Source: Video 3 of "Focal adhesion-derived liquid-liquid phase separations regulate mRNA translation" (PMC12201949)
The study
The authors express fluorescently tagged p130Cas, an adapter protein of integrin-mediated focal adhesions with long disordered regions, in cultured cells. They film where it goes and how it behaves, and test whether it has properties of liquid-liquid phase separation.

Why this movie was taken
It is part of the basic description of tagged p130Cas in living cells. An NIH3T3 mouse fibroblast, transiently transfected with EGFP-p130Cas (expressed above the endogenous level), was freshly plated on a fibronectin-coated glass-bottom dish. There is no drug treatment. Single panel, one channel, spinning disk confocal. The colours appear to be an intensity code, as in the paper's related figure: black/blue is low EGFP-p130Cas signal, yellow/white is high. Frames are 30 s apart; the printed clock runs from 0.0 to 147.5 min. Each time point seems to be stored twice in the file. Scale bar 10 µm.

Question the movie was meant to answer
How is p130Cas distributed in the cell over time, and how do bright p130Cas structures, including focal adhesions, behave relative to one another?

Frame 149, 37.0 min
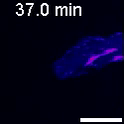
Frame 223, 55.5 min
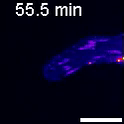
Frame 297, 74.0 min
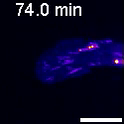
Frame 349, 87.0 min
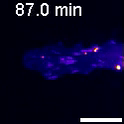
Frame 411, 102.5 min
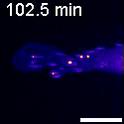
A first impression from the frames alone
Compact p130Cas puncta form inside focal adhesions and leave them as mobile bodies. Seen: very bright round bodies appear within elongated p130Cas streaks. One leaves a still-intact streak at about 46.5-48 min, and another slides along and off the upper adhesion at about 84.5-87 min while that streak remains. Established: adhesion adapters normally exchange with the cytosol molecule by molecule and adhesions turn over in place; purified p130Cas can phase separate. Inference: adhesions may act as nucleation sites that release p130Cas-rich condensates, possibly carrying signalling partners or other cargo into the cytoplasm. Endocytic vesicles carrying integrin and p130Cas, or overexpression aggregates, are alternatives.

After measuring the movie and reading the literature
Bright p130Cas droplets bud from cell adhesions
In one fibroblast overexpressing p130Cas, most bright round spots of the protein start on the cell's anchoring streaks and at least three were seen to move off a streak that was still visible, which is the central observation the paper itself reports.

Focal adhesions are the plaques by which a fibroblast grips its substrate. The first reader saw compact bright p130Cas spots appear inside these streaks and move away. That is real, in this one cell. On the bridged adhesion a spot brightens in place between 42 and 45 min and leaves by 47 min, with streak area 80 to 76 px; the streak then thins to 40 px by 50.5 min. On the upper adhesion a spot slides about 1.5 µm between 82 and 88 min and lies clear of the visible streak at 89-92 min. A third departs a lower adhesion at about 103-114 min. The file shows no splices.

Do spots start on adhesions more than chance? A permissive test was inconclusive here (6 of 8, 3.9 expected, P=0.13) and in video 2. With a stricter mask and images from 3-8 min earlier, births sit on streaks in 5 of 8 cases here (1.7 expected, P=0.013), 8-9 of 12 in video 1 and 4 of 6 in video 2. That threshold was set after the first test, and births are not independent. Between a quarter and three-eighths of births are off streaks, and one spot moved onto an adhesion. Adhesions are thus a favoured starting place, not the only one.

The best reading is condensates that start at adhesions and sometimes detach. This movie shows shape, place and motion only. Liquid behaviour and partners come from the paper: fusion, FRAP, hexanediol loss, paxillin and FAK co-emerging. That the departing spot carries old adhesion material is untested. Vesicles are not excluded by this movie. Expression is about 4-5 times endogenous, and untransfected fibroblasts show no obvious droplets, although MCF7 cells show endogenous spots.

None of this is new. The abstract, Results and Fig 1B report p130Cas spots emerging from adhesions, citing Videos 1-3; this movie's legend is about the return step. Nearest other work is on tensin 1, whose condensates form as adhesions disassemble; phase separation of purified p130Cas was reported earlier.

Whether shedding drains the parent adhesion cannot be settled: saturation, masking and decay of a droplet-free adhesion all stand in the way. Unsaturated data with a second adhesion marker, and photoconversion, would be needed. The finding is correct and is the paper's own headline.

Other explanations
1. Overexpression-driven condensation, with the adhesion only the densest seed: about 50% likely as a qualifier, not exclusive of the main reading. For: 4-5x expression, none obvious in untransfected MEFs, some births off streaks. Against: endogenous spots in MCF7.
2. Endocytic or other membrane vesicles: about 10%. For: mobile round bodies would look alike, and I saw no membrane marker in the passages and figures opened. Against: growth to large round bodies and coalescence, FRAP and hexanediol, little or no talin or vinculin.
3. Bodies from elsewhere passing over adhesions: under 10% as the general case. For: single plane, dimming that may be focus, 3 of 8 births off streaks, one spot moving onto an adhesion. Against: gradual brightening in place before movement and birth-site enrichment in three movies.
4. Display or compression artefact: under 2%. Spots persist for many minutes; no splice.

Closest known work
PMC12201949 (source, opened): same protein, cells and phenomenon; nothing in the observation is left as new.
PMC13396368 (opened by passages): tensin 1 condensates form as focal adhesions disassemble, also at endogenous level. Same: adhesion-derived condensates filmed live. Differs: another protein; condensates near adhesions hardly move; direct fusion with newly forming adhesions not seen.
PMC8791637 (opened by passages): purified phosphorylated p130Cas and FAK phase separate and promote integrin clustering. Differs: adhesion assembly; I saw no droplets leaving adhesions in the passages read.
PMC5376188 (abstract only): active Src moved from adhesions to autophagic structures; a membrane-linked alternative for a related protein.

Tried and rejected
Colour-table inversion fitted poorly at the bright end (99th percentile residual 103), so it only located spots. The permissive chance test was not significant here (P=0.13) or in video 2 (P=0.15). The first rank test was partly circular and included two hand-added births; it was replaced by earlier windows and automated births. Adhesion loss on droplet release was confounded by saturation and masking. Automated tracks in a check can swap between neighbouring spots, so departures were counted by eye. Literature searches returned the source and tensin 1 papers as the only close cases.

